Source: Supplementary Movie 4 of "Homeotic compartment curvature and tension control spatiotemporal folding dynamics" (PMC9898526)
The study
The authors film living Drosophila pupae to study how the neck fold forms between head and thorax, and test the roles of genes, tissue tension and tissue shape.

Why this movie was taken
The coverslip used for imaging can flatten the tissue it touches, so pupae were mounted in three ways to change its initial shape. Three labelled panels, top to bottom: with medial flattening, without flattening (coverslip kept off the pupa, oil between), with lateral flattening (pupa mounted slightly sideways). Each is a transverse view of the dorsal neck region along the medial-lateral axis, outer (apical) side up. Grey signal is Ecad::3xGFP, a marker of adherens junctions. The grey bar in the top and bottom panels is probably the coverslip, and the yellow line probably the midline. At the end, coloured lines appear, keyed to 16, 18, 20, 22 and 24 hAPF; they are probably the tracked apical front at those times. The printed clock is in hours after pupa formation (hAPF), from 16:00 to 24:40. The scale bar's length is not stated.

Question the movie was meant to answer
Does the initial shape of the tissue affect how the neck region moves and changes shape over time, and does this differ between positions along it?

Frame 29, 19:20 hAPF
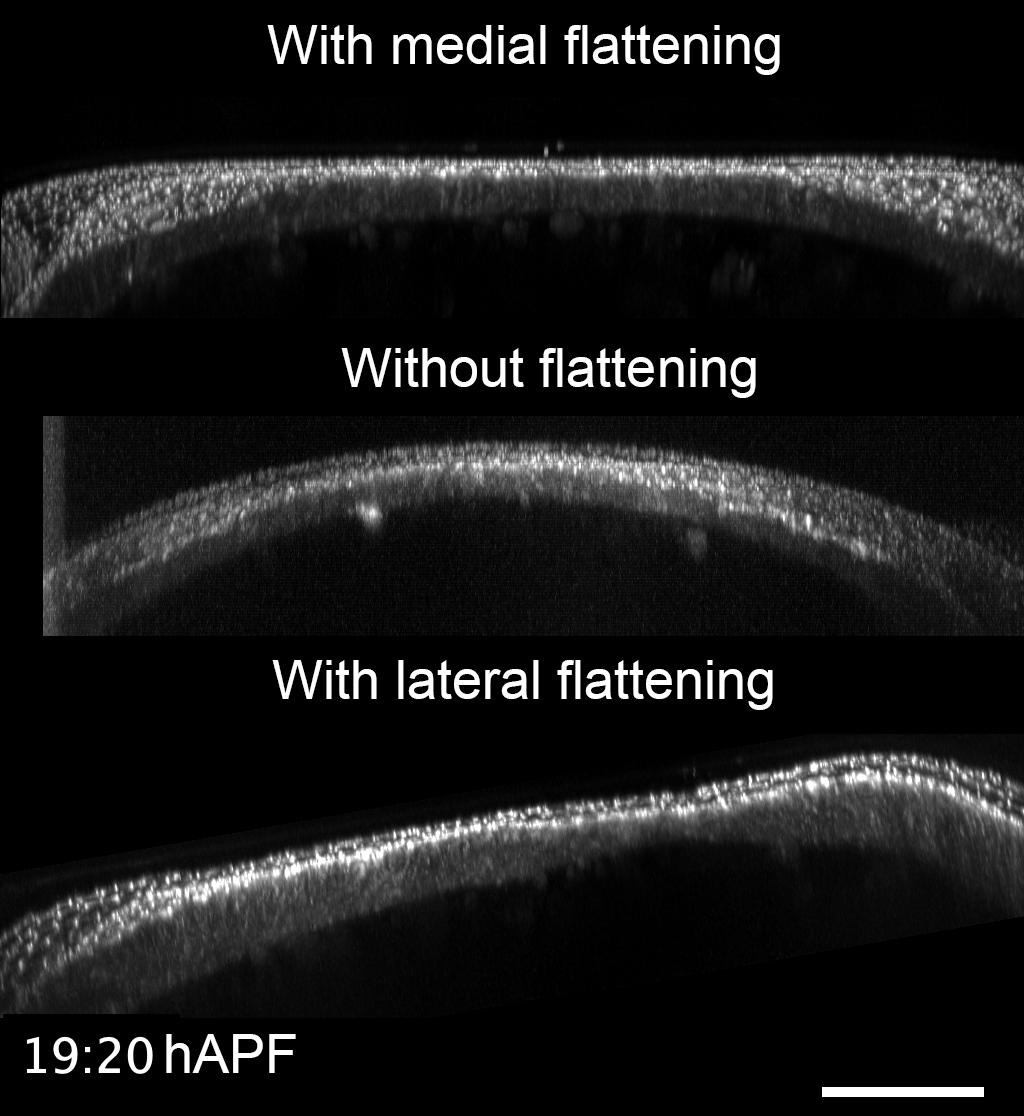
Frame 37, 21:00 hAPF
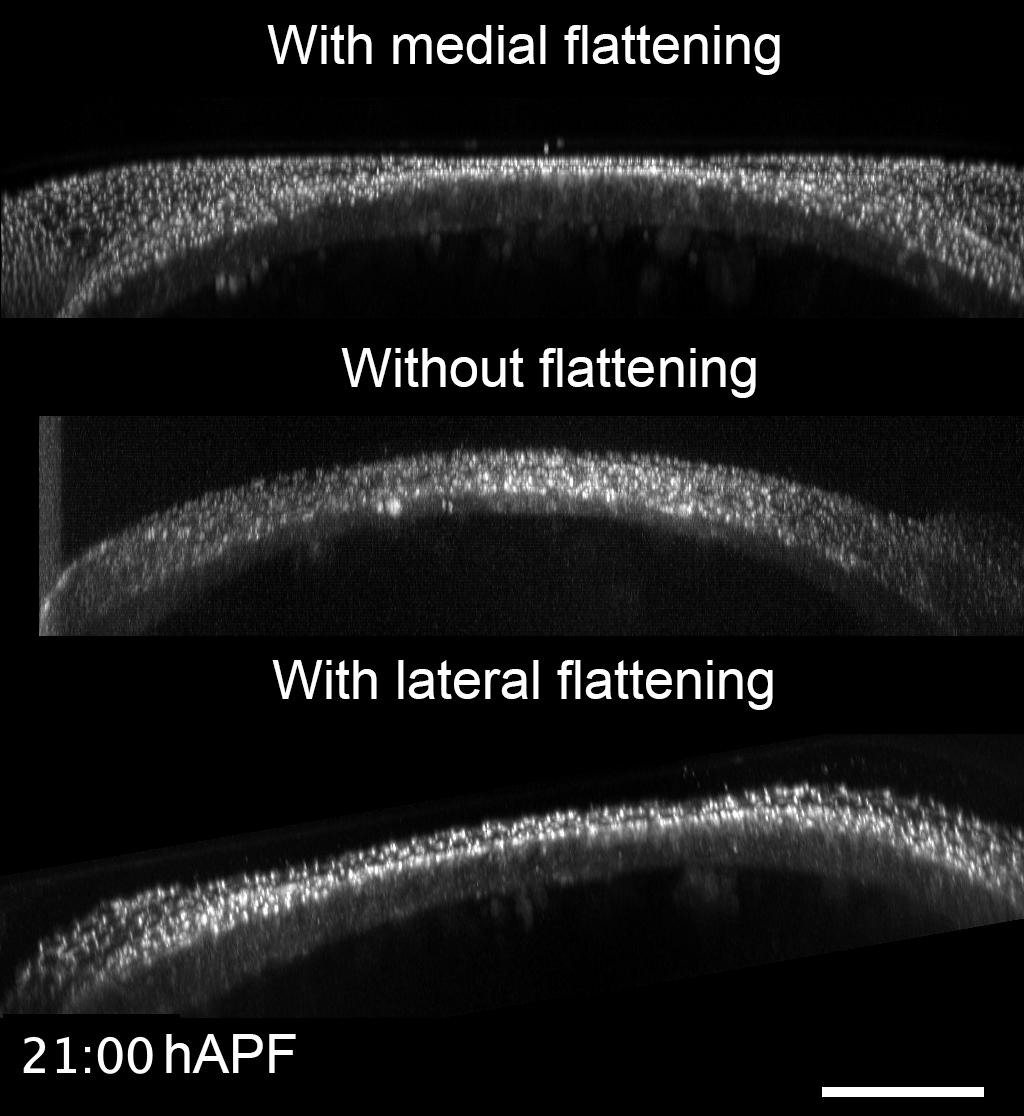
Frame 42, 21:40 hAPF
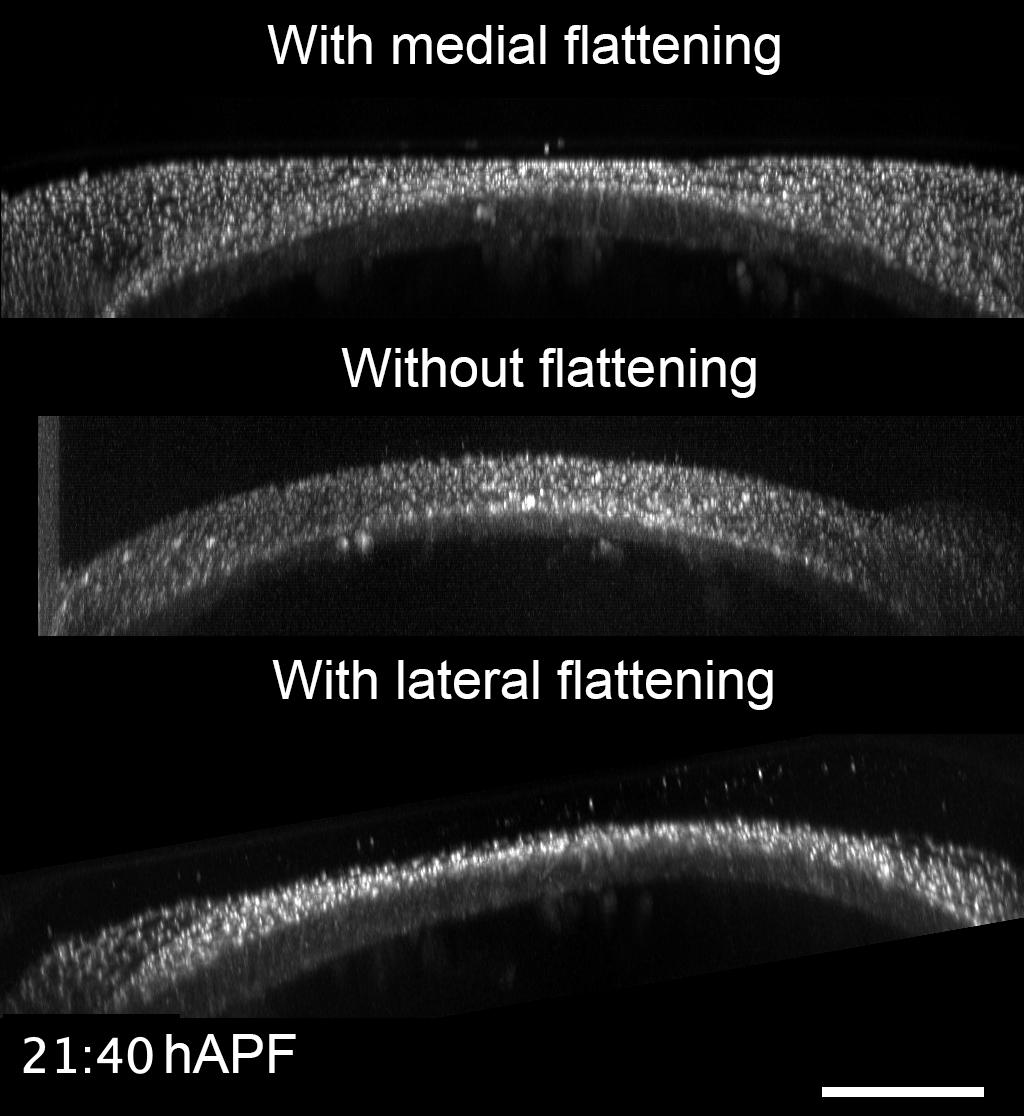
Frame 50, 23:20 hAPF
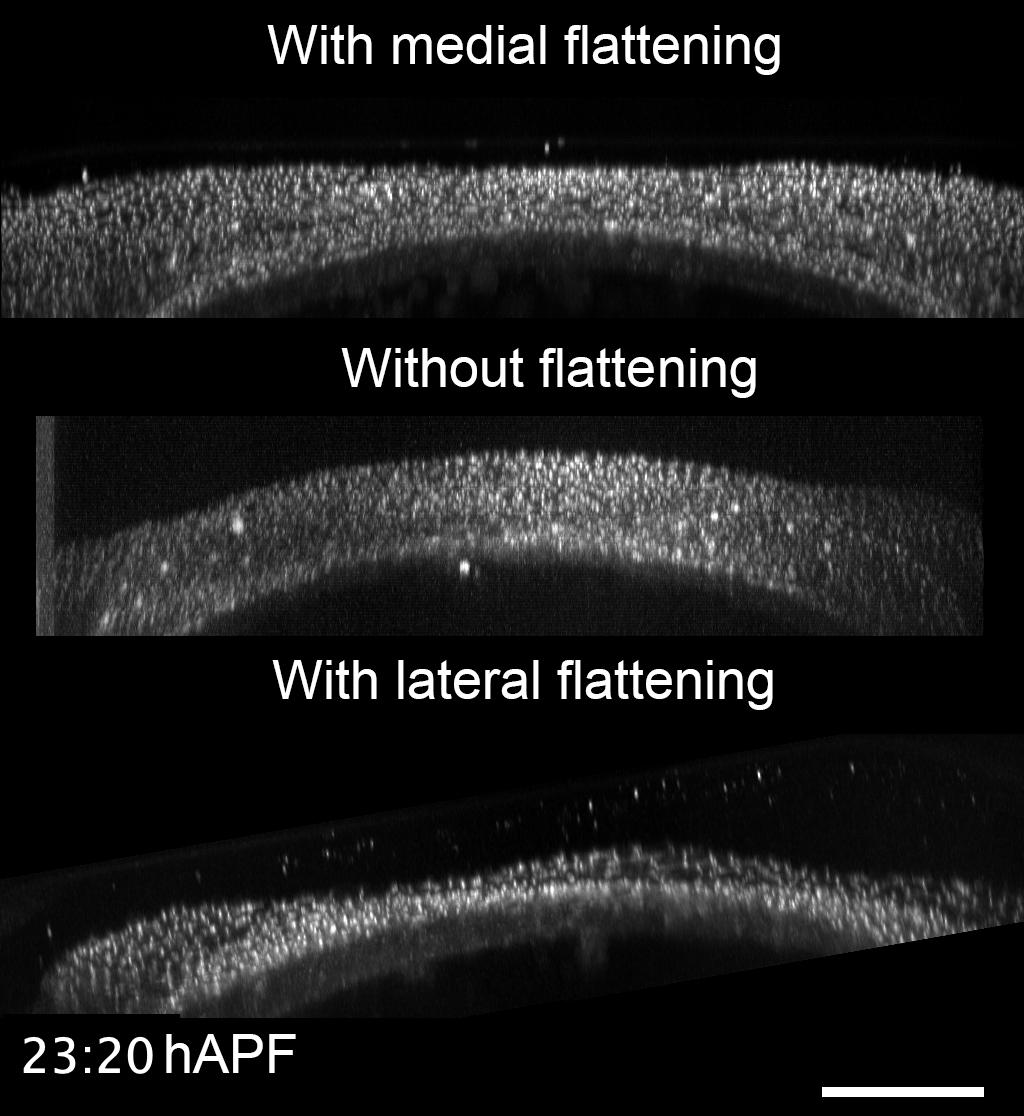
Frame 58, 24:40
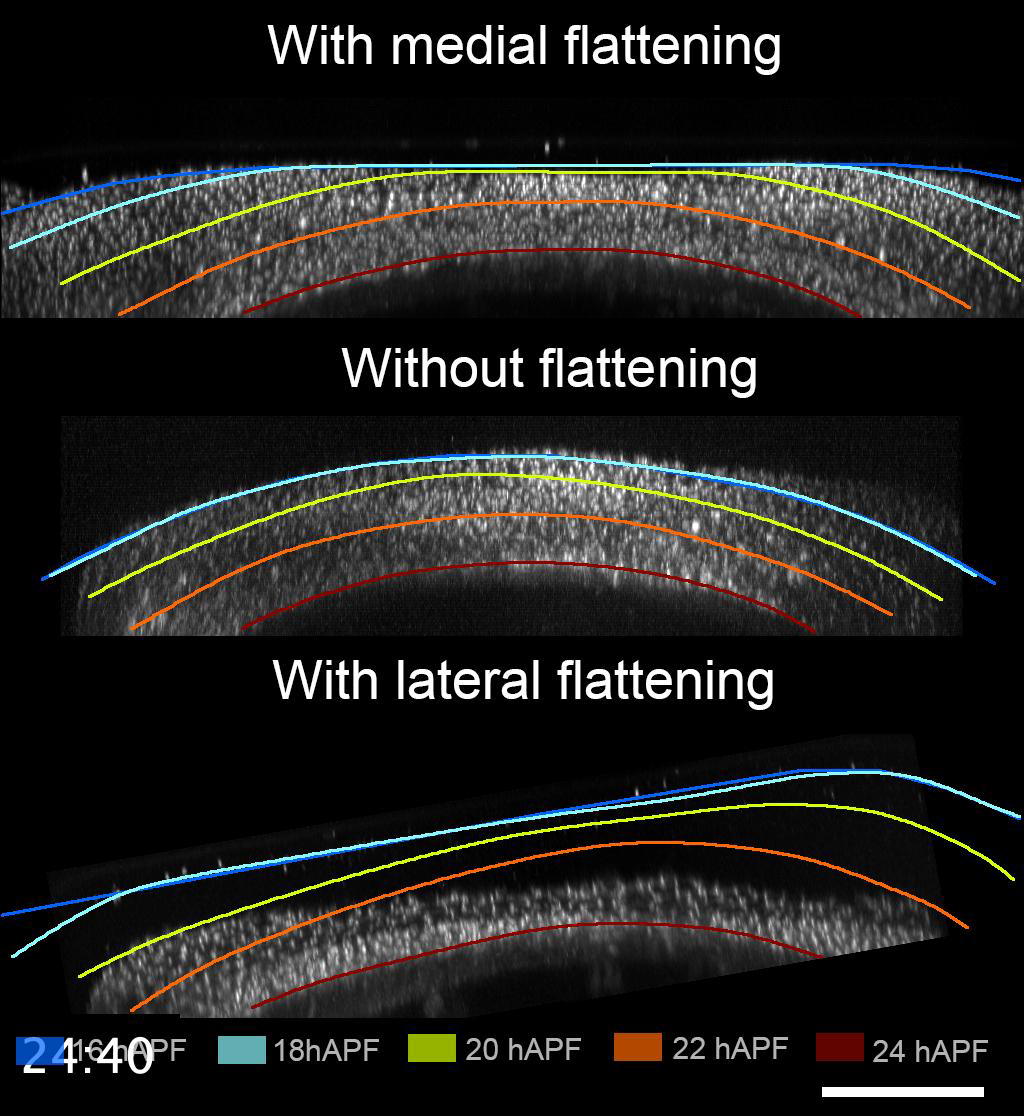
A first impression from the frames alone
The epithelium peels away from the probable cuticle as a travelling front that starts abruptly on the bent side. Seen: the bent side stays near the outer boundary until 19:20, has dropped by 20:00, and the gap then widens across the midline and reaches the flattened flank over the following hours. Inference: apical attachments fail progressively, like peeling, so adhesion may gate when a tensed curved sheet can move. Coverslip pressure or tissue shrinkage could produce the same gap.

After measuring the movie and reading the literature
Pupal neck sinks from both ends, not peeling
In the one fly pupa filmed pressed on one side, the tissue at the neck fold sinks first near both ends and last in the flat middle, as the paper already reports for curved and flat regions, and the film cannot show whether the tissue peels off its cuticle.

Two things cannot be tested here: whether the epithelium is stuck to the cuticle, and whether the gap exists at a fixed place along the body. There is no matrix label, and the view follows the fold.

As the neck fold forms, a strip of epithelium between head and thorax sinks under the pupal cuticle. In the single laterally flattened pupa a dark gap grows between fixed specks and tissue. The first reader saw peeling that starts abruptly on the bent side and crosses to the flattened flank.

The gap is real: nil before 19:40, about 16 µm on the bent side and 3 µm in the flat centre at 21:00, 15-25 µm over flank and centre at 24:00. It is smaller in the other two mounts.

One direction is not confirmed. The flank's outer end passes 3 µm at 20:00, as early as the bent side, and the flat part just flank-ward of the midline is last, at 21:00-21:20. The authors' fold-front lines deepen 17.7 and 20.1 µm at the two ends and 4.5 µm between, from 18 to 20 hAPF. The order is not clean: the midline itself also passes 3 µm at 20:00, and the right half alone does run from bent side to centre.

Abruptness is doubtful. The onset spans 20 min, not 40. Methods say each picture projects a 10-20 µm strip re-centred on the fold, with dust on the apical matrix as drift reference. Speck turnover follows step size over nine intervals (Spearman 0.82), yet is large only at frame 42 and at the end, and weak at two other big steps. Moving the strip explains part of the jumpiness, and the first step is untested.

The spatial order is what the paper reports: the non-flattened side deepens faster in 11 pupae, and curvature spreads from both sides inward in 10 medially mounted ones. Against this, curvature in this pupa ranks deepening only moderately (0.51 and 0.48), and nearly flat flank positions still sink 7-12 µm in two hours.

The authors argue against adhesion. In Movie 5 a severed unflattened pupa shows tissue about 5 µm below a cuticle line at 16:00, at 4 of 5 positions, but no line can be seen before the cut, so this is only a hint. Load-bearing matrix links to the cuticle are known at the pupal wing margin.

What is seen is ends-first sinking in one pupa, already published as a curvature effect. The mechanism of the gap is open. What would be new, extra separation from the cuticle in this mount, is unproven, and I score it low.

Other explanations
(1) Progressive failure of apical attachments gates movement (the proposal): about 10%, untested. For: late, uneven opening, an ordered advance from bent side to centre, and sinking of nearly flat flank positions. Against: the far end of the flank leads too; the authors argue attached tissue would break the linear speed relation. In Movie 5's one severed unflattened pupa, tissue lies 14-16 px (about 5 µm) below a cuticle line at 4 of 5 positions at 16:00 and about 21-26 µm at 24:00 at the 3 positions readable. But the tissue top moved only 0-4 px at the cut and no line is resolved before it (0 of 5 positions), so the offset may have existed already or the image settings may differ; cutting may also break links. This is a hint only.
(2) Molting separation frees the tissue and tension pulls it down: about 30% as a contributor, compatible with the best explanation. For: pupal wing and cuticle separate by molting after 16 hAPF. Against: tissue in the medial mount stays within 2-6 µm.
(3) Whole-animal sinking or shrinkage: about 10% as main cause. For: near-synchronous steps, including one at frame 39 in the medial panel. Against: 4-fold differences in depth along the fold.
(4) Coverslip holding the flat part: about 10%. For: flat part last. Against: flat severed tissue deepens slowly though still under tension (Fig. 7c, N=9; Supplementary Fig. 11g,h).

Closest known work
PMC9898526 (source, opened): same event; curved regions sink first, curvature spreads to the flat region, adhesion argued against. Left over: the unmeasured gap between cuticle and tissue in the lateral mount.
PMC4574473 (Etournay 2015, opened at matching passages): pupal wing epithelium separated from cuticle by molting is still held by matrix links at its margin; cutting them makes it retract, and dumpy mutants retract abnormally. Same kind of link; differs in tissue, in-plane pull, and no travelling front.
PMC6231767 (Megaselia serosa, abstract only): spreading waits for decoupling from the yolk sac; a different interface.

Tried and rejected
One-way front over the whole width: not supported at four thresholds and three gap sizes. A 40-min onset interval: clock and pictures out of step. Global image drift as sole cause: specks stay within about 1-2 px. Slab change as the full explanation of every step: not supported by the stricter test. Curvature alone as a tight predictor in this pupa: only moderate. Cuticle separation before the cut in Movie 5: not resolvable. The 22-24 h printed-line values at x=170-240 and 870 are colour mis-picks and unused.

